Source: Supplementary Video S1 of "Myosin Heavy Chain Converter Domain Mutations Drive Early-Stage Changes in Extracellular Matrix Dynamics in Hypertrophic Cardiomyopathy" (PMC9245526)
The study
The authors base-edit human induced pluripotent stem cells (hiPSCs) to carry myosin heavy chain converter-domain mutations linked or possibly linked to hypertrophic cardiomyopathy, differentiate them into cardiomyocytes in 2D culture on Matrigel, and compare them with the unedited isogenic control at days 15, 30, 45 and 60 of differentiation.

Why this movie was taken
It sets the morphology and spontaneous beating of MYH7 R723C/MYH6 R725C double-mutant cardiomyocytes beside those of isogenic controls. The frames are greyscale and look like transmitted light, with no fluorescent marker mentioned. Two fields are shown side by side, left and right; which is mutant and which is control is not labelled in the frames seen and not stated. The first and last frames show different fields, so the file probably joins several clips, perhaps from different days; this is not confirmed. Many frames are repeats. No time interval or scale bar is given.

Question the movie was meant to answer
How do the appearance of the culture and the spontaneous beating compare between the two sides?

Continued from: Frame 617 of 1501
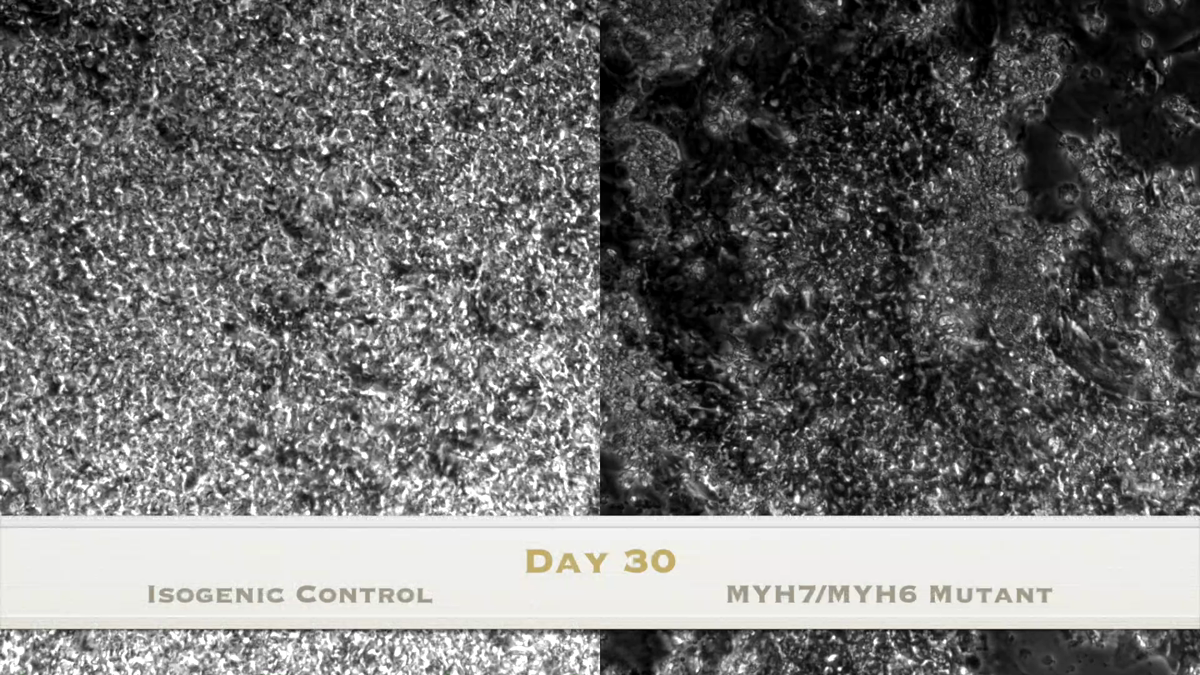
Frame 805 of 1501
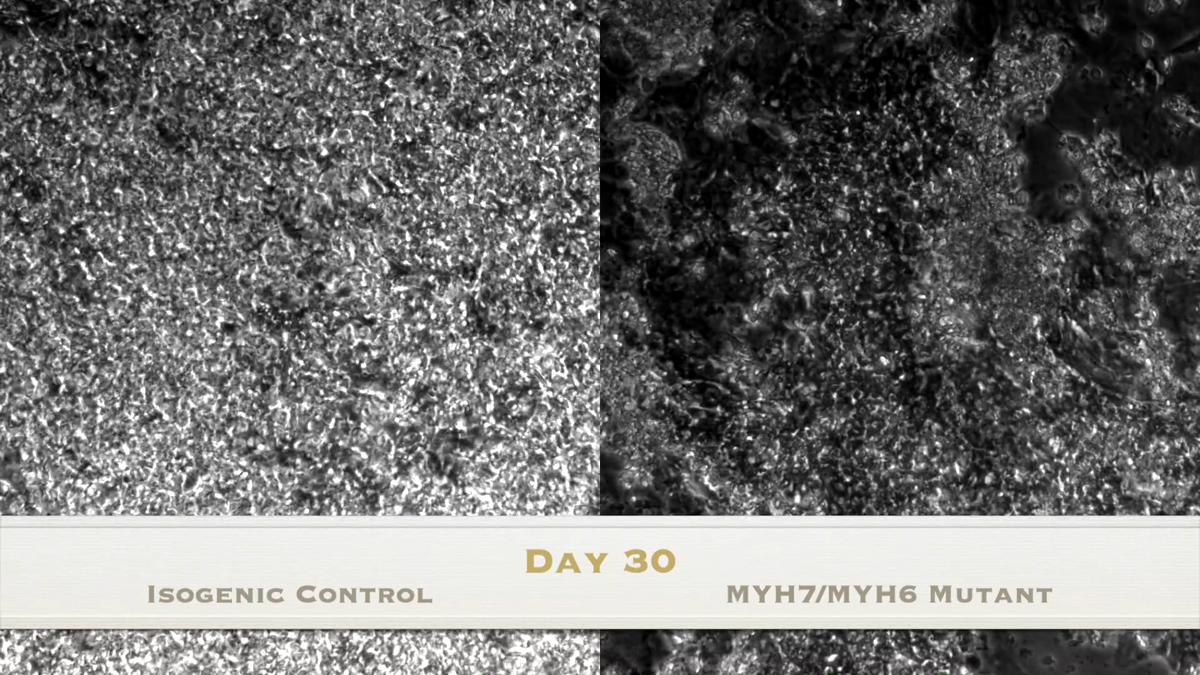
Both day 30 cultures beat regularly, the control about every 40 frames and the mutant about every 51. The control completes five beats and the mutant four. The control moves almost everywhere, and each beat has two stages: a small shift one way, then a larger, faster pull that carries most of the carpet in the opposite direction before it springs back. Monolayers on rigid surfaces often show such multiphasic motion when differently contracting cells pull against each other, even with uniform action potentials (PMC9299844), so this need not mean uneven excitation.

The mutant's movement is smaller and patchier, greatest in thick tissue beside the openings, and it is held for about 20 frames. Its moving parts share one rhythm and rise nearly together, so the bridges probably carry excitation between islands, although the muscle could also be joined outside this view. The openings return to the same outline after each beat: the islands tug on their attachments without visibly retracting. Slower rate and smaller motion here do not by themselves show weaker myosin.

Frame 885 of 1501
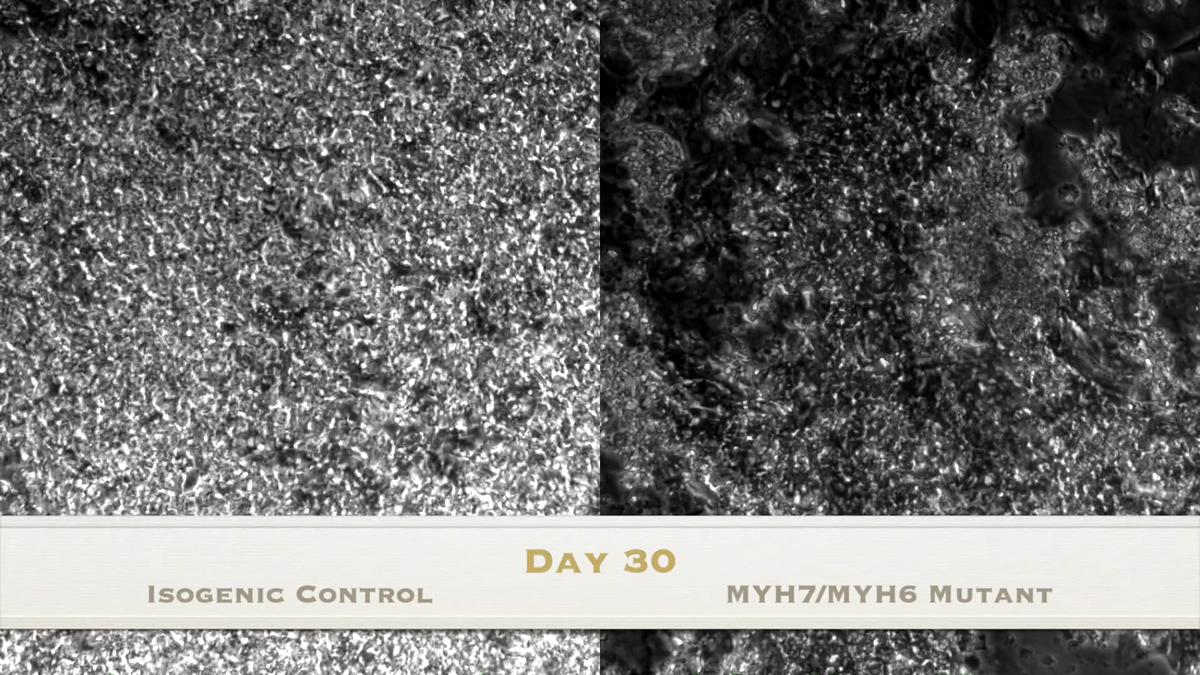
The day 30 cultures continue at their separate rhythms: the control completes two more beats and the mutant one, with a second mutant contraction held as the interval ends. The softening of the control's darker pockets is part of a pull shared by almost the whole carpet, and each time the cells return to their resting places. Because Matrigel and neighbours store the strain, the layer is restored without lasting displacement.

In the mutant, thick tissue along the openings shortens and lets go while large parts of the islands hardly move. Those still parts could be non-muscle, firmly attached, or pulled equally from opposite sides. The mutant's contraction is sustained for about twice as long as the control's main pull, though the control's two-stage motion makes its duration hard to compare. The openings neither widen nor close over the cycle, so any break-up of this layer happened before the recording or is too slow to see in it.

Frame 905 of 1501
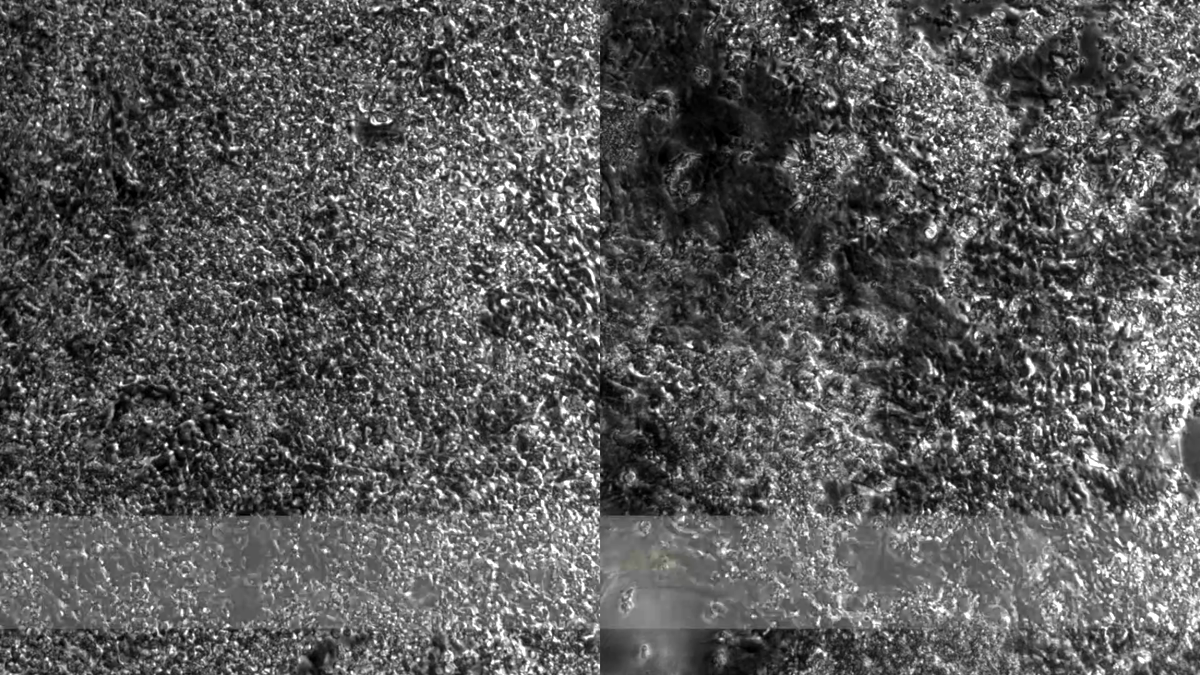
The day 30 cultures are both in motion up to the cut. The mutant holds a contraction and begins to let go, while the control rests briefly and then starts the small first stage of its next beat.

The new fields are probably day 45, judging by a label only just appearing. If the sides keep their order, the control is again a closed carpet of small, grainy cells, broken only by a few dark pits and creases. The mutant again forms thick, uneven tissue beside smooth, thinly covered openings, where scattered, sharply outlined cells sit alone. Those could be non-muscle cells, or cardiomyocytes rounding up after losing their neighbours.

A broken mutant layer in two successive samples makes chance seeding somewhat less likely. Chronic tension against weak adhesion, cell loss, or one unevenly differentiated batch followed over time would all still fit. A single view of these fields says nothing yet about beating.

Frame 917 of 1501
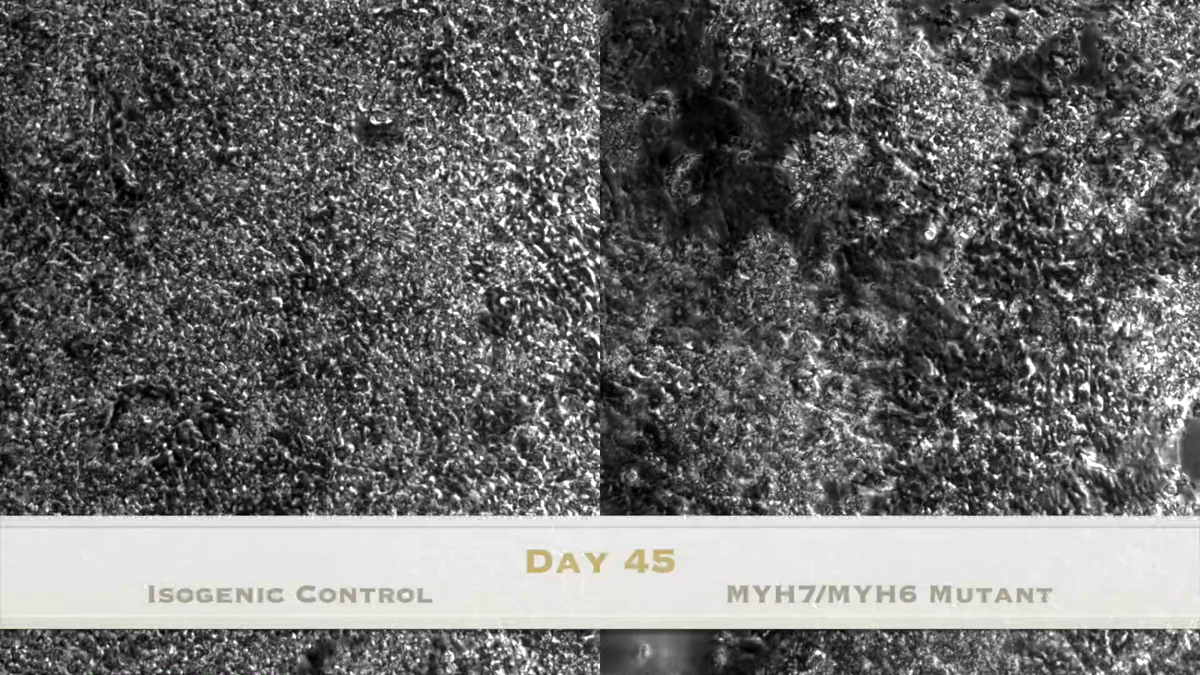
These are confirmed as day 45 cultures, with the isogenic control and double mutant on their usual sides, so the broken, uneven layer is again the mutant. Both catch the end of a beat. The control's grainy cells move back together over the first several frames and then lie still. The mutant's thick tissue is let go slightly later: its texture shifts, the cells in the dark opening move a little, and the rim of the far gap alters as the pull is released. This late change is therefore relaxation, or a brief overshoot past rest, more than the start of a contraction.

The sheets reverse cleanly because the strain is elastic: as calcium falls and myosin detaches, attachments and neighbours pull each cell back. In similar cultures, beta-myosin usually keeps gaining on alpha-myosin by this age, so R723C probably carries more of the mutant effect. One partial beat on each side gives no rate yet.

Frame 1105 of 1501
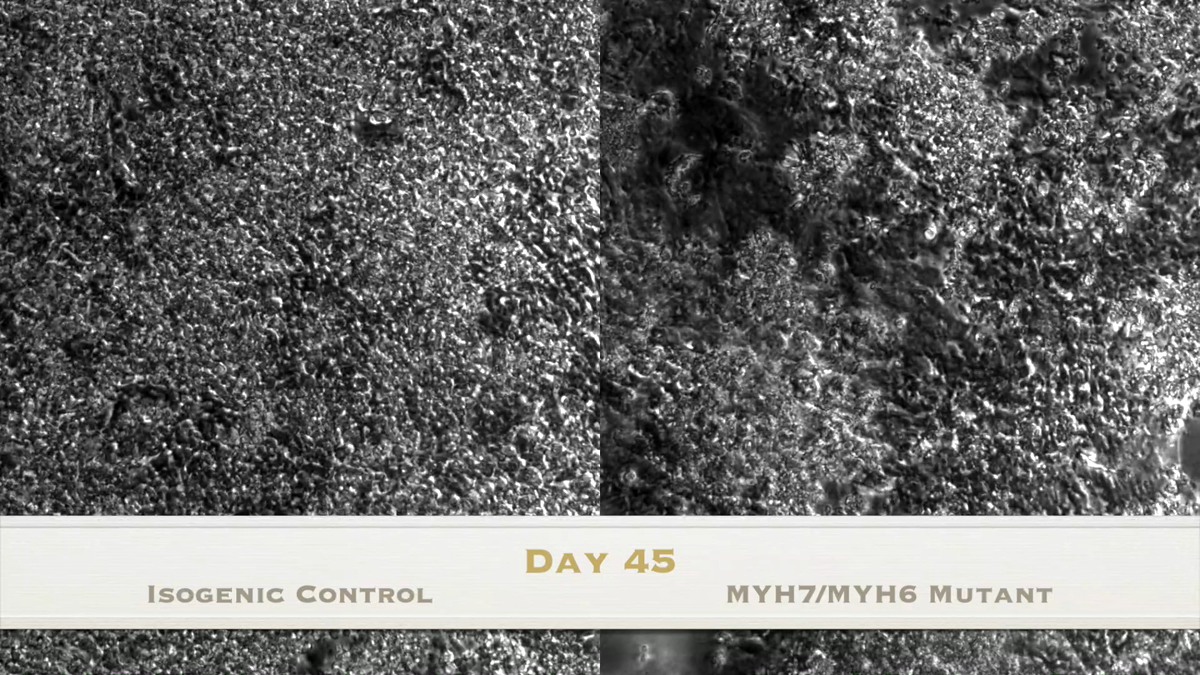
Both day 45 cultures beat steadily: the control completes seven beats about 28 frames apart and the mutant five about 37 frames apart. The control's pull is strongest toward the side bearing long dark creases and fades across the rest of the carpet, so one part of the sheet shortens or yields more than the others. In the mutant, the largest movements are beside the dark opening and in the thick tissue near the far gap, and the isolated cells in the opening are tugged and returned with each beat.

Moving parts on each side share one rhythm, with differences in timing of only a few frames, so even the broken mutant layer acts largely as one coupled tissue. Both sides pause at rest between beats, and neither shows lasting displacement. The mutant's excursions are somewhat smaller at their largest, but cells at a free edge and cells inside a closed carpet meet different resistance. The rate difference is the safer reading; force is not measured.

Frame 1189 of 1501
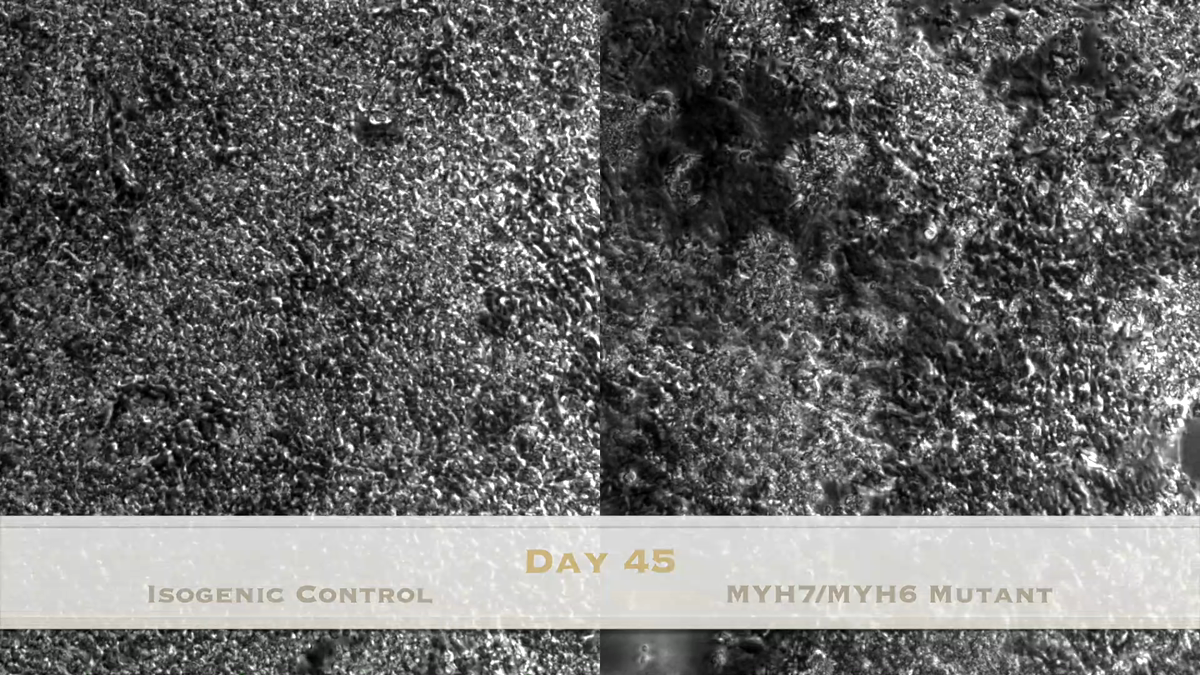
The day 45 cultures keep their rhythms, with three more control beats and two more in the mutant. The control carpet holds the same interval of about 28 frames, and the mutant about 37, so both pacemakers are regular and neither slows, drops a beat or speeds up in this stretch. The arched crease in the control moves only slightly because it lies away from the most active part of the sheet. In the mutant, tissue around the dark opening and beside the far gap makes the repeated pull and recoil.

The return to the same resting position after every beat means these sheets are beating elastically on their attachments. Slow, sustained shortening or retraction is not visible in either layer over the clip. Whatever broke up the mutant layer, whether chronic cyclic tension, cell loss or uneven differentiation, is not progressing fast enough to see here.

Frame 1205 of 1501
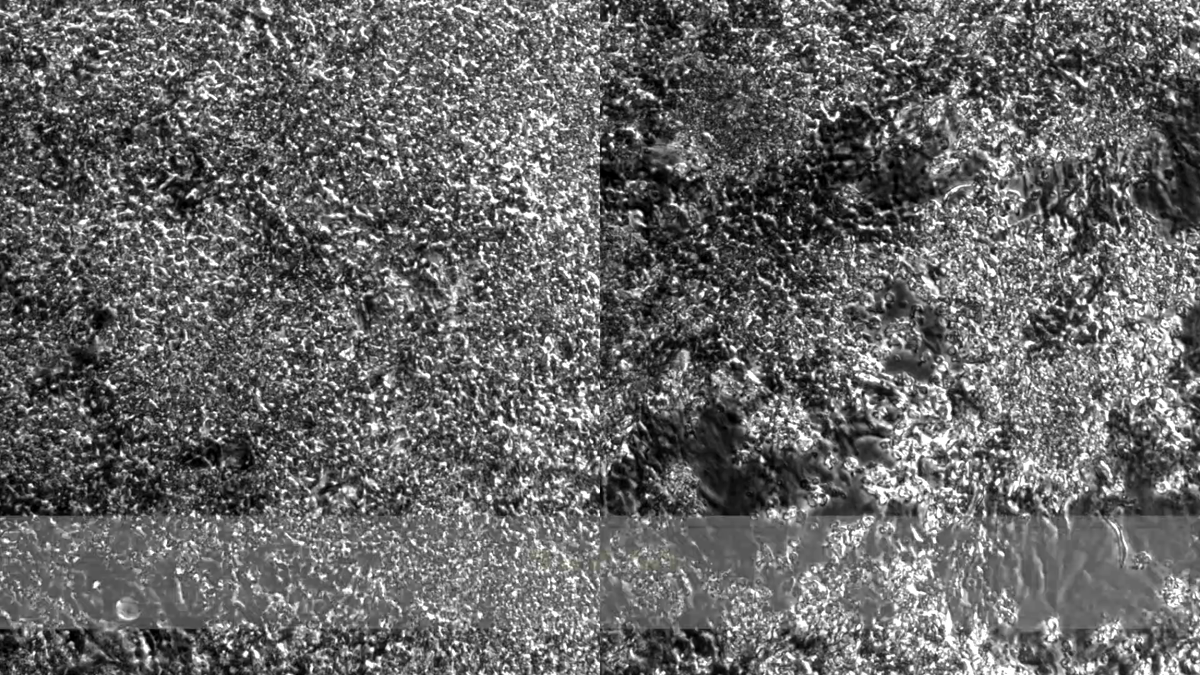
Both day 45 cultures rest and then start one more beat just before the cut. The mutant's thick tissue moves first and the control follows a few frames later, each close to its own schedule.

The new fields are probably day 60, the last age in the study, though the label is not yet readable. If the sides keep their order, the control is still a closed carpet of small, grainy cells with a few dark pits. The mutant is again broken up: dense, grainy tissue surrounds dark hollows and smooth patches, and some patches carry roughly parallel streaks. Those streaks could be elongated non-muscle cells, or thin cells and matrix drawn taut between islands that pull on them.

This would be the third successive age with an uneven mutant layer, which makes a chance choice of field less likely. One batch followed over time could still carry early patchiness or cell loss forward, so the pattern does not prove excess tension. A single view says nothing yet about beating.

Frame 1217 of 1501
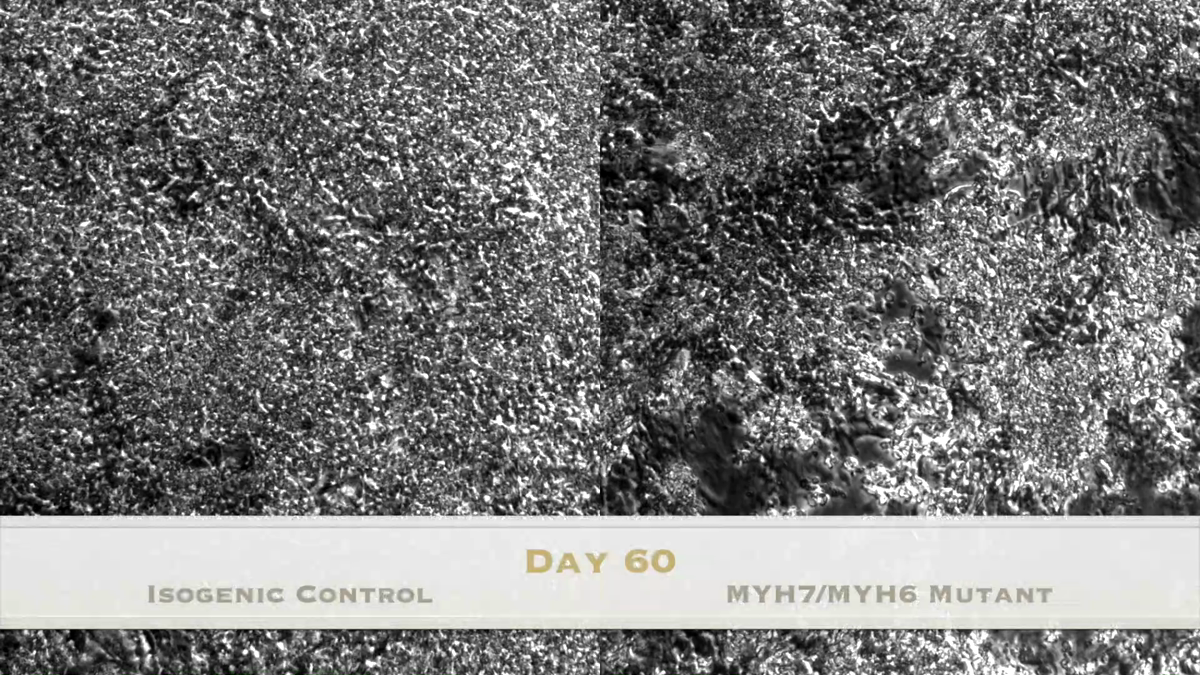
These are confirmed as day 60 cultures, with the isogenic control and double mutant keeping their sides, so the broken layer belongs to the mutant for a third successive age. The control is relaxing from a beat: its grainy cells shift together over the first several frames and then settle. The mutant's dense tissue and hollows move much less, and too little over this short interval to place in a cycle.

In similar long-term cultures, beta-myosin usually forms a larger share of the motor pool by now, so R723C probably carries more of the mutant effect. Beating often slows with maturation as inward-rectifier potassium current grows and pacemaker current falls, but the control's interval shortened from day 15 to day 45, so age alone has not set the rate in these fields. The control's closed layer shows that time in culture alone need not break up the sheet; batch differences, cell loss and excess tension all remain possible in the mutant.

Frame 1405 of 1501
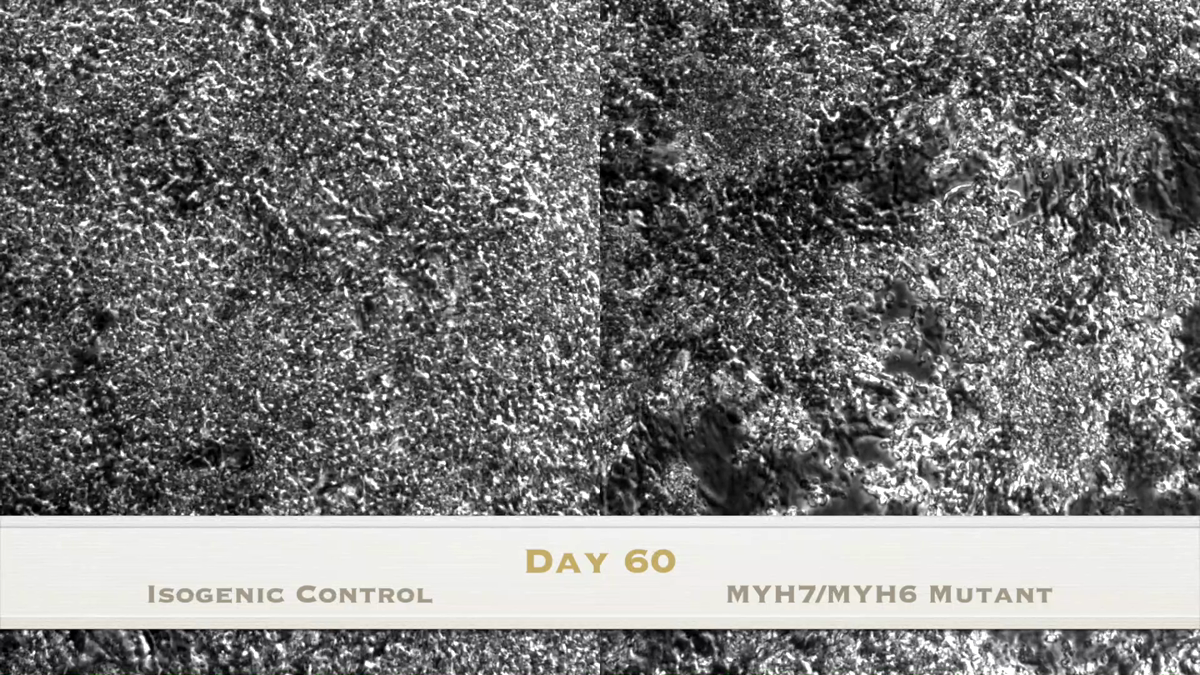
Both day 60 cultures beat throughout, the control twice as often as the mutant: eight beats about 24 frames apart against four about 49 frames apart. Almost the whole control carpet moves, its cells pulled broadly outward from around the dark pits and then back. The mutant's excursion is about half as large at a typical spot, strongest in dense tissue near the edges of its hollows and streaked patches.

The mutant's cycle is drawn out. A fairly quick stroke, probably contraction, is followed by a long-held position and a slower return, and different parts of its tissue lag each other more than in the control. Slow relaxation, slower spread of excitation through a broken layer, or islands pulling against one another could each do this. HCM-linked converter mutations can impair relaxation, but a longer cycle also tends to lengthen the beat, so cause cannot be assigned. The openings return to the same outline each time and are not visibly widening.

